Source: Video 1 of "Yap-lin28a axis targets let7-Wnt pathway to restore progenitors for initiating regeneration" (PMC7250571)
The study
The authors injure neuromasts, the small sense organs of the zebrafish lateral line, and test how they respond. A neuromast has sensory hair cells in the center, surrounded by support cells and mantle cells. In their "severe injury" protocol, larvae are kept in the Notch pathway inhibitor LY411575 from 3 to 5 days post-fertilization, which depletes support cells, and then given neomycin to kill mature hair cells (LY+neo).

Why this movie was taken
It follows one neuromast live after LY+neo in an ET4;ET20;cldnB:H2Amcherry larva, anaesthetised and mounted in agarose for confocal imaging. Green is GFP: ET4 labels hair cells and ET20 labels mantle cells; support cells carry neither. Red is H2A-mCherry, a histone tag marking nuclei. Single panel. The printed clock runs from 24:00 to 40:00 (hours after LY+neo); distinct frames are about 5 min apart (inferred from the frame count). White dots and "CD" labels are annotations added by the authors. Scale bar 10 µm.

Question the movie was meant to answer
What do the cells of the neuromast do during this period after injury, and which cell types are involved?

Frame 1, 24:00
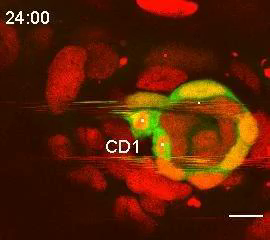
A neuromast normally replaces lost hair cells from its support cells: in other work, these divide after neomycin and often produce pairs of new hair cells, while Notch signalling keeps some support cells from differentiating. Mantle cells form the outer rim and rarely divide when only hair cells are killed (PMC6363392). Here the support-cell pool was depleted before the hair cells were killed, so the movie tests whether the remaining support cells can rebuild the organ or whether mantle cells also leave quiescence.

At 24 h the organ is small and its core is sparse. The mantle survives as a nearly continuous rim of GFP-positive cells with elongated, curved nuclei. Inside it lie about five or six GFP-negative nuclei, partly hidden by scan streaks and probably residual support cells, and no strongly ET4-bright hair cell is evident in this plane, consistent with effective killing. One rounder nucleus sits in a dark, faintly fluorescent cell body whose identity is uncertain.

On one side, two dotted GFP-positive cells with compact nuclei lie beside "CD1", which probably means cell division 1. Their place at the rim suggests they are mantle cells, although GFP alone cannot separate ET20 from ET4. They may be sisters, but no mitosis is visible in this frame, so their relationship rests on the authors' annotation.

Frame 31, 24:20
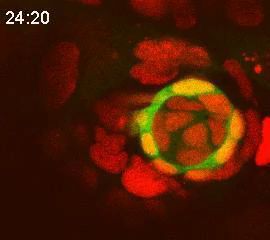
The CD1 pair appears to be leaving mitosis and returning to interphase within the mantle. The daughter nearer the rest of the rim had a small, compact nucleus at 24:00. Its nucleus has since become a larger, smoother oval aligned with the ring, as expected when chromatin decondenses and a daughter spreads back into its epithelial position. This strengthens the case for a recent mantle-cell division, although no metaphase or anaphase was seen. The sister fades to a blurred GFP patch just outside the ring. Neighbouring nuclei outside the organ fade or change too, so the focal plane has probably shifted, and its dimming is not evidence of death or lost GFP.

The rim now closes into a rounder ring, perhaps partly for the same reason. Seven GFP-negative nuclei are resolved inside it, so a sizeable group of probable support cells survives. None shows condensed mitotic chromatin here.

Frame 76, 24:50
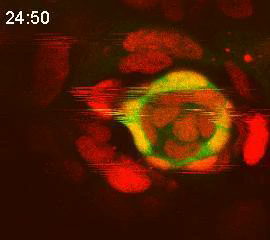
The mantle's two probable CD1 daughters are settling into interphase, and both remain attached to the rim. The daughter that had rounded into an oval now has a longer nucleus curved along the ring, much like its undivided neighbours, as expected if the cell is flattening back into its circumferential shape. Its sister, a blurred patch at 24:20, is again a distinct GFP-positive nucleus bulging slightly outward beside it. This supports the earlier reading that it had left the focal plane rather than died. If the pair are sisters, the division has so far added a cell to the mantle itself, with neither daughter moving inward or losing GFP.

Elsewhere no cell is visibly dividing. The seven GFP-negative nuclei inside remain smooth and evenly labelled, with no condensed chromatin, but some could be in S or G2 phase, which H2A-mCherry does not reveal, so this is not evidence of quiescence. Scan streaks and small focus changes account for most other shape differences.

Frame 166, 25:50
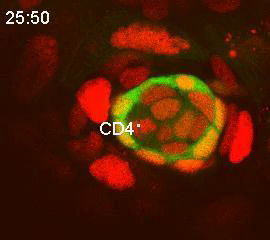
The neuromast is now regenerating through division in both compartments: within an hour, two support cells and one mantle cell enter mitosis. The first support cell (CD2) condenses its chromatin at 25:20 and has two separated sister chromatin masses by 25:30; both daughters stay inside the ring as small, GFP-negative nuclei. In the mantle, the CD3 cell's long nucleus shrinks at 25:25 and becomes a narrow chromatin band at 25:30, with GFP filling the surrounding cell, and is marked as two daughters at 25:40. One is now a compact GFP-positive nucleus still in the rim; its sister is not clear in this plane.

A second support cell (CD4), previously a crescent-shaped nucleus lying against the CD1 daughters, has condensed since 25:40 and sits in a dark, rounded cell body, not yet divided. With mitosis so soon after 24:50, these cells were probably already in G2 then. Their close timing suggests a shared injury response, though chance is possible, and daughter fates remain open.

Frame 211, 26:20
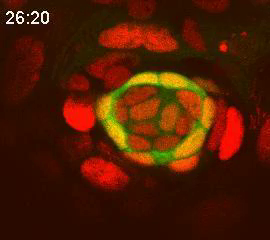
The CD4 support cell completes mitosis, and its daughters return to interphase within the support-cell compartment. The condensed chromatin of 25:50 has become two separate compact masses by 25:55, spaced along the inner face of the mantle, so the cell divided roughly parallel to the rim. By 26:05 both daughters have smooth oval nuclei, and by 26:20 they match their neighbours in texture, as expected from rapid chromatin decondensation and nuclear envelope re-formation. The inner CD2 daughter comes to lie between them, so neither set of sisters is staying as a tight pair and the support cells are intermixing as they multiply. Neither CD4 daughter shows clear GFP, but it is too early to exclude a hair cell fate.

In the mantle, two elongated GFP-positive nuclei now sit end to end at the CD3 site, including the sister that was unclear at 25:50, so CD3 has added a cell to the rim. Nine GFP-negative nuclei lie inside, up from seven, as two support-cell divisions predict. No new mitosis is evident at 26:20.

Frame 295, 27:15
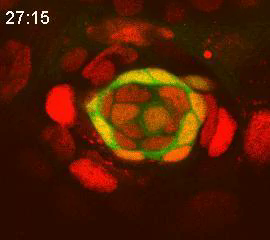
The neuromast passes through this hour without a visible division, so the first cluster of mitoses is followed by a lull. All of the roughly nine nuclei inside the ring keep smooth, evenly labelled chromatin, and the mantle nuclei stay in a closed, single-layered rim. No daughter cell is seen to cross between compartments. Cells may still be growing or replicating DNA, which the histone tag cannot show.

The clearest change is in one central cell, whose elongated nucleus broadens from about 26:45 and is nearly round by 27:15, with weak GFP around it. GFP over this nucleus has risen by about a third since 25:00, while the mantle is unchanged and the GFP-negative support nuclei show no rise. A general gain in brightness would not do that, so early ET4 onset in a future hair cell is the likelier reading. Rounding before mitosis is possible too, but its chromatin has not condensed; a different optical level could explain the shape.

A GFP-positive nucleus just outside the rim becomes clearer, probably a mantle or interneuromast cell coming into focus, since ET20 marks both in other work (PMC4823859). One mantle cell looks pointed outward at 27:15, but tissue and focus shift then, so this is not evidence of migration.

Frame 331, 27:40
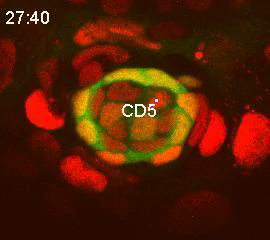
The lull ends as another support cell, marked CD5, probably enters mitosis just inside the mantle. Until about 27:30 its nucleus is long, curved and evenly labelled. By 27:35 it has contracted and become mottled, and at 27:40 it is a small, rounded mass in a darker cell body, as expected when chromatin condenses and the cell rounds up. No separated sister chromatin is visible yet. The cell lacks clear GFP, so this would be the third support-cell division so far, against two marked in the mantle: the surviving support cells are still rebuilding their own pool.

The central cell with weak GFP keeps a round, uncondensed nucleus beside CD5. That weakens the idea that it was rounding up for mitosis and leaves early hair cell differentiation possible, though unproven. The mantle cell that looked pointed at 27:15 is again a smooth oval in the closed rim, which supports the earlier doubt about migration.

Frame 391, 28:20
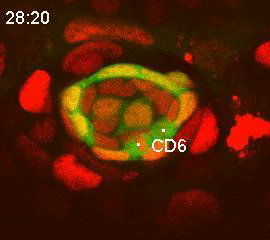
Both compartments keep proliferating: the CD5 support cell divides, and then a mantle cell, CD6, goes through mitosis. CD5's condensed chromatin at 27:45 gives way to two marked daughters at 27:50, though chromatin is clear at only one mark. From 27:55 a second compact, bright, GFP-negative nucleus lies against the mantle nearby and is probably the sister. Both then lengthen just inside the rim, confirming the division suspected at 27:40.

The CD6 cell still has a long, smooth GFP-positive nucleus at 28:00. By 28:05 it has rounded up and bulges inward, with GFP filling the cell as its nucleus loses its outline, probably because the envelope has broken down. Two daughters spread along the rim are marked from 28:15; at 28:20 only one chromatin mass is clear. That daughter lies slightly inside a neighbouring mantle nucleus; mitotic rounding could explain this, so it is not yet evidence of a fate change. The marked tally is now three divisions in each compartment.

The weakly GFP-positive central cell keeps its round nucleus, now more clearly ringed by GFP. Its nuclear GFP is about half again its 25:00 level, and its neighbour's has begun to rise more slowly, while support nuclei stay flat. This favours ET4 onset in two new hair cells over a focus effect.

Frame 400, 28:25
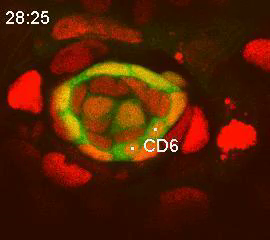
The CD6 mantle division is now confirmed, because both daughters have a visible nucleus. At 28:20 only one chromatin mass was clear. Five minutes later a small H2A-mCherry-labelled nucleus lies at each marked site, surrounded by GFP-bright cytoplasm. The pair is spaced along the rim, so the mantle cell probably divided roughly parallel to the ring. The small nuclei fit early mitotic exit, when the envelope re-forms around chromatin that is still compact. The cells also bulge less into the organ, and a smooth support-cell nucleus now shows clearly on their inner side. This suggests that mitotic rounding is relaxing, although a small focus change may contribute.

One daughter is in line with the rim, while the other still lies just inside a neighbouring mantle nucleus. Both keep GFP, but the reporter protein could outlast a change in identity, so their fates remain open. The weakly GFP-positive central cell and the support cells show no new mitosis.

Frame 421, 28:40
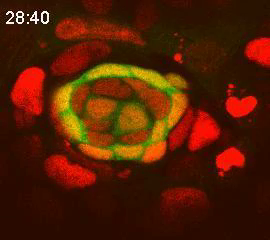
The CD6 mantle daughters complete their return to interphase and rejoin the rim. Their small post-mitotic nuclei enlarge by 28:30 and are smooth and elongated along the ring by 28:40, as expected when chromatin decondenses and the cells flatten. The daughter that lay inside a neighbouring mantle nucleus is now in line with it, which supports mitotic rounding over an early fate change.

Outside the organ, a GFP-negative cell divides, probably a skin cell to judge by its place. Its dense metaphase chromatin persists to 28:30, splits abruptly by 28:35, and the sister masses move further apart by 28:40. Small H2A-mCherry bodies lie beyond both sides of the plate and stay poleward in anaphase. The bodies on one side were already just outside the smooth interphase nucleus by about 28:00, before its chromatin condensed. Those at least are therefore probably older micronuclei or debris rather than chromosomes that failed to align in this division; the single body on the other side, seen from 28:15, could be either. This division is not part of neuromast repair.

Both central cells with weak GFP keep uncondensed nuclei, consistent with early hair cell differentiation.

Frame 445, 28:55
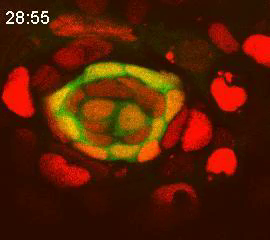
The neuromast stays between divisions, while the skin cell beside it finishes mitosis. Inside the organ, the support-cell nuclei remain smooth, the CD6 daughters hold their places in the GFP-positive rim, and the two weakly GFP-positive central cells keep round, uncondensed nuclei. Slow growth, DNA replication or differentiation could still be under way.

The skin daughters move further apart and their chromatin masses swell into larger, rounder nuclei, as expected when the nuclear envelope re-forms and chromatin decondenses. The notch in each nucleus faces away from its sister, probably marking the spindle-pole side where the centrosome sits. The small H2A-mCherry bodies lie on that side too. Since some of them predate this mitosis, the spindle may simply have left them at the poles. Around the upper daughter they now crowd into the notch but remain distinct, so they may persist as micronuclei or fuse with the main nucleus.

A nucleus below the organ turns crescent-shaped at 28:55, but other nuclei appear simultaneously, so a focal shift is likely.

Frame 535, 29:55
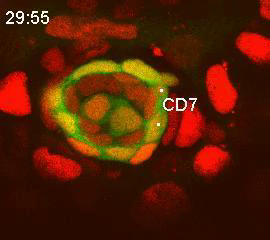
The mantle keeps adding cells: a fourth marked mantle division, CD7, takes its tally past the support cells' three. The CD7 cell keeps a smooth, elongated nucleus until 29:25. By 29:35 that outline is lost and GFP fills much of its place, as expected once the nuclear envelope breaks down. Two daughters are marked at 29:45, spread along the rim, so mitosis takes roughly 20 minutes or less. Neither daughter has a full nucleus yet. The long GFP-positive nucleus at the lower mark was already there before the division and is a CD6 daughter; the lower CD7 daughter appears only as a brighter cap of chromatin against its outer edge, while its sister's chromatin is faint. Neither has visibly left the mantle.

The two central cells stay uncondensed. Nuclear GFP in the more advanced one is now about 1.7 times its 25:00 level, and its neighbour's is also higher, while support nuclei have not gained any. This favours hair cell differentiation over a focus effect.

In the skin daughters, the nuclear notches fill in as interphase shape returns. Some small H2A-mCherry bodies remain separate, probably as micronuclei or debris, while others may have fused or left the plane.

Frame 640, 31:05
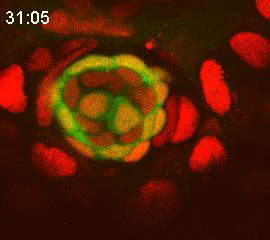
The mantle accommodates the CD7 daughters by thickening locally from one cell layer to two. The upper daughter, faint at 29:55, forms a compact GFP-positive nucleus by 30:05, which then enlarges in the rim. The lower daughter's chromatin cap grows from 30:00 and by 30:15 is an oval nucleus bulging from the outer face of the rim, with H2A-mCherry intensity like its sister's. The elongated GFP-positive nucleus on its inner side is the CD6 daughter that was already in the rim before CD7 divided.

The double layer persists to 31:05, so it is more than flicker. It arises because the new daughter settles outside a neighbour, which points to crowding after two nearby mantle divisions rather than to a mantle cell moving inward. The inner cell keeps GFP and remains against the rim, although it may have been pressed inward a little.

No new mitosis is evident. One central cell shows a smaller nucleus within clearer, brighter GFP-positive cytoplasm. Its nuclear GFP keeps climbing while the mantle's falls slightly, further favouring hair cell differentiation.

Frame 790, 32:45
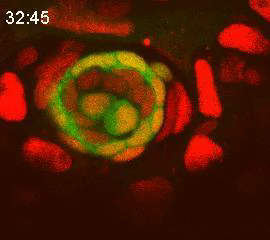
The support cells resume dividing: CD8 enters mitosis just inside the mantle and brings the marked tally to four divisions in each compartment. Its broad, GFP-negative nucleus at 31:40 becomes a small, condensed mass in a dark cell body by 31:55, and two daughters are marked by 32:05, spaced roughly along the rim. By 32:45 smooth GFP-negative nuclei fill the site, so both daughters have probably returned to interphase as support cells, for now.

One central cell now looks much more like a young hair cell, with a round body, distinct border and GFP-rich cytoplasm around an off-centre nucleus. Its nuclear GFP has about doubled since 25:00, as rising ET4 expression predicts. Its neighbour keeps a round nucleus with weaker GFP, but that too has risen by over half while support nuclei show no gain. It is therefore probably a second hair cell maturing more slowly.

At the CD7 site the double layer remains, with its inner cell, the CD6 daughter, partly staggered along the rim behind the outer one. Both keep GFP, which fits local rearrangement under crowding.

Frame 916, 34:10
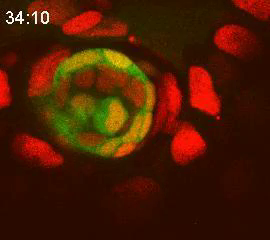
The neuromast enters another lull in division, while its two central cells continue to look more like hair cells. The more advanced cell keeps a broad crescent of GFP-rich cytoplasm, with its nucleus pushed to one side and elongated from about 33:20. Its neighbour now seems to follow: its nucleus looks smaller from about 33:55, and a GFP-positive cytoplasm becomes visible beside it, much as in the first cell earlier. This fits staggered ET4 onset in two young hair cells. However, the nearby mantle blurs at 34:10, so a tilt or focus change may exaggerate the second cell's change.

The support-cell nuclei remain smooth and GFP-negative, with no visible mitosis; growth or DNA replication could continue unseen. At the CD7 site, the two nuclei that were staggered at 32:45 lie side by side again by 34:00, so the rim stays two cells thick there. Both cells keep GFP and neither has clearly entered the support-cell compartment.

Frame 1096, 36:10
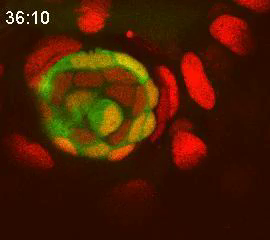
The neuromast goes two hours without a visible division and seems to be differentiating and repacking its cells. The more advanced central cell keeps a thick crescent of GFP-rich cytoplasm, and its nucleus stays displaced to one side and about 1.5 times longer than wide, as at 34:10. Its nuclear GFP has levelled off at about twice its starting value. This looks like a lasting polarised arrangement of nucleus and cytoplasm in a young hair cell. Its neighbour shows GFP beside its nucleus faintly at first, then more consistently from 35:10, even while much of the rim is sharp. This makes blur a weaker explanation and favours a second, less mature hair cell.

A smooth, GFP-negative nucleus becomes clear from 35:10 between the advanced cell and the CD7 double layer. It is probably a support cell entering the plane or that space. Both double-layer mantle cells keep GFP and stay paired for two hours as plumper ovals, which suggests stable crowding without evident entry into the support-cell compartment.

Outside the organ, a probable skin nucleus is mottled at 35:50 and compact from 36:00 to 36:10, suggesting mitotic entry, although movement or focus could contribute.

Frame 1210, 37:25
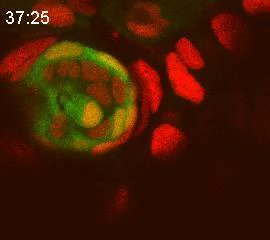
The support cells divide again after the two-hour lull: CD9 brings their marked tally to five, against four in the mantle. Its GFP-negative nucleus is still smooth at 36:20, loses its outline in a dark cell body by 36:35, and two daughters are marked along the inner face of the rim at 36:45. Small, smooth nuclei line the nearby rim from 37:00, fitting a return to interphase, although blur on that side leaves one daughter unclear. Across the organ, an unmarked GFP-negative nucleus becomes mottled and irregular from 37:15 to 37:25, so another support cell is probably entering mitosis.

The more advanced hair-cell-like cell now appears elongated, with its nucleus at one end and GFP-rich cytoplasm tapering toward the center. The taper ends at a small dark cleft with a second GFP-positive column on its far side. This suits two hair cells whose apical necks meet at the organ's center, but an oblique section could contribute. The neighbour's nucleus fades as the adjacent mantle blurs, so the plane has probably tilted; this is not evidence of death. The paired CD7-site mantle nuclei stay GFP-positive.

Outside, the probable skin cell suspected of entering mitosis splits into two compact chromatin masses by 36:40, which swell as the daughters re-form their nuclei.

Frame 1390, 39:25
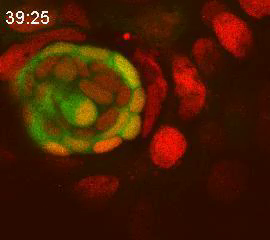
The neuromast enters its densest cluster of divisions since the first: two support cells and one mantle cell divide within about an hour, bringing the marked tally to seven support-cell and five mantle divisions. An unmarked support cell probably precedes them. The nucleus that was mottled at 37:25 becomes a short, bright bar at 37:30, about half the area of the smooth nucleus seen there at 37:10, and then a smooth oval by 37:45. That is the course of metaphase and exit, although only one daughter is in plane. CD10's daughters are marked at 38:05, one under the rim and one nearer the center, so this support cell probably divided obliquely. CD12 has a broad nucleus at 38:45, marked daughters at 39:05 and smooth, GFP-negative nuclei nearby by 39:25, fitting expansion of the support pool.

The CD11 mantle cell rounds up and bulges inward at 38:40-38:45, filled with GFP, and has two daughters by 38:50. By 39:05 two GFP-positive nuclei lie end to end in the rim, so its inward bulge was mitotic rounding, not departure from the mantle. The CD7-site pair also stays GFP-positive.

The hair-cell-like cell keeps its tapered, GFP-rich end for two hours, pointing at the same central cleft, which strengthens the apical-neck reading. The GFP column across the cleft also persists and probably belongs to its neighbour.

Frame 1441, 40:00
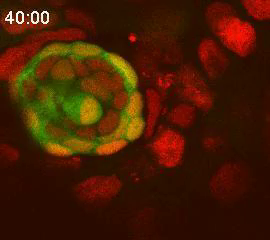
The neuromast ends the movie between divisions. Smooth GFP-negative nuclei line the inside of a closed GFP-positive rim, and the paired mantle cells at the CD7 site remain side by side with GFP. Over 16 hours the authors marked seven support-cell and five mantle divisions, and one more support-cell mitosis at about 37:30 probably went unmarked, so both compartments proliferate after this injury. No mantle daughter visibly left the rim or lost GFP, so the mantle appears mainly to renew itself here, though a later fate change remains possible.

The hair-cell-like cell stays GFP-rich. Its taper is blunter over the last ten minutes but still faces the central cleft, so this is more likely a change of optical level than lost shape. Across the cleft the GFP-positive column is joined by a small, weakly GFP-positive nucleus, probably the neighbour coming back into plane. Two young hair cells are therefore likely, the second less certain because its nucleus was out of plane for about three hours.

Just outside the rim, speckled H2A-mCherry fragments appear at 40:00 where a flattened nucleus had been. This could be a dying skin cell or debris inside a phagocyte, but other nuclei appear simultaneously, so a focal shift may have exposed them.

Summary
A neuromast normally replaces hair cells from dividing support cells, while its mantle rim stays largely quiescent. Here, after support-cell depletion and hair cell killing, both populations proliferate. At 24:00 the organ has a sparse core inside a surviving GFP-positive rim, which already contains a probable daughter pair (CD1). Support cells and a mantle cell then divide between 25:20 and 25:55. Further divisions follow at about 27:45 (support), 28:05 and 29:35 (mantle), and 31:55 (support). After a lull, four more marked cells divide from about 36:35 to 39:05. The authors mark seven support-cell and five mantle divisions in total; another support-cell mitosis at about 37:30 probably went unmarked.

Support daughters stay inside the ring without clear GFP. Mantle daughters keep GFP and stay in the rim, which locally becomes two cells thick. Meanwhile two central cells that do not visibly divide gain GFP. One roughly doubles its nuclear signal from 25:00 to 33:00 and its neighbour follows more slowly, while support nuclei do not gain, so both probably become young hair cells. By 40:00 about a dozen GFP-negative nuclei are visible inside, up from seven, although focus affects this count.

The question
The cells divide, and both support cells and mantle cells take part. The movie answers this clearly for one organ. CD2 and CD4 (25:20–26:20) show support-cell division, and CD6 (28:05–28:40) and CD11 (38:40–39:05) show mantle division. CD1's mitosis was not seen, and some other daughters rest on annotation.

Daughter fates are answered only partly. Daughters appear to rebuild their own compartments, with no visible mantle-to-support conversion. This matches laser-injury lineage tracing, in which mantle cells produced only mantle cells (PMC5903862). However, one plane, persistent GFP and 16 hours cannot exclude conversion, and mantle cells do make support and hair cells in medaka (PMC6363392). Without a mild-injury control, the movie alone cannot show that severe injury caused the mantle response; mantle cells are reported to divide only rarely when hair cells alone are killed (PMC6363392).

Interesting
1. Two central cells gain GFP without visibly dividing after 24:00, one ahead of the other. They could be sisters from an earlier division that mature unequally, or each could differentiate directly. In the study's Video 3, also after LY+neo, one atoh1a-positive cell divides at about 24–26 h into two hair cells, which makes an earlier division plausible here. Their late GFP-rich processes meet at a central cleft, as apical necks do in Video 2. Confidence is high for the first cell and moderate for the second; their origin is unknown. Imaging an atoh1a reporter from the time of injury, with EdU, would test this.

2. Mantle cells at the CD7 site stay two deep from 30:15 to 40:00. The lower CD7 daughter settled outside a CD6 daughter that was already in the rim, so this is probably crowding after two nearby divisions rather than inward movement. The inner cell could still move inward later. The layering is fairly certain; its meaning is less so. Photoconverting single mantle cells and following them in 3D for days, with support-cell markers, would distinguish these.

3. A probable skin cell divides with H2A-mCherry bodies at its spindle poles (28:30–28:55), some of which remain separate. Some were beside the nucleus before chromatin condensed, so they are probably older micronuclei or debris carried through division; the other may be a misaligned chromosome. Confidence is moderate. Centromere and lamin labels, plus untreated and unimaged controls, would test this.

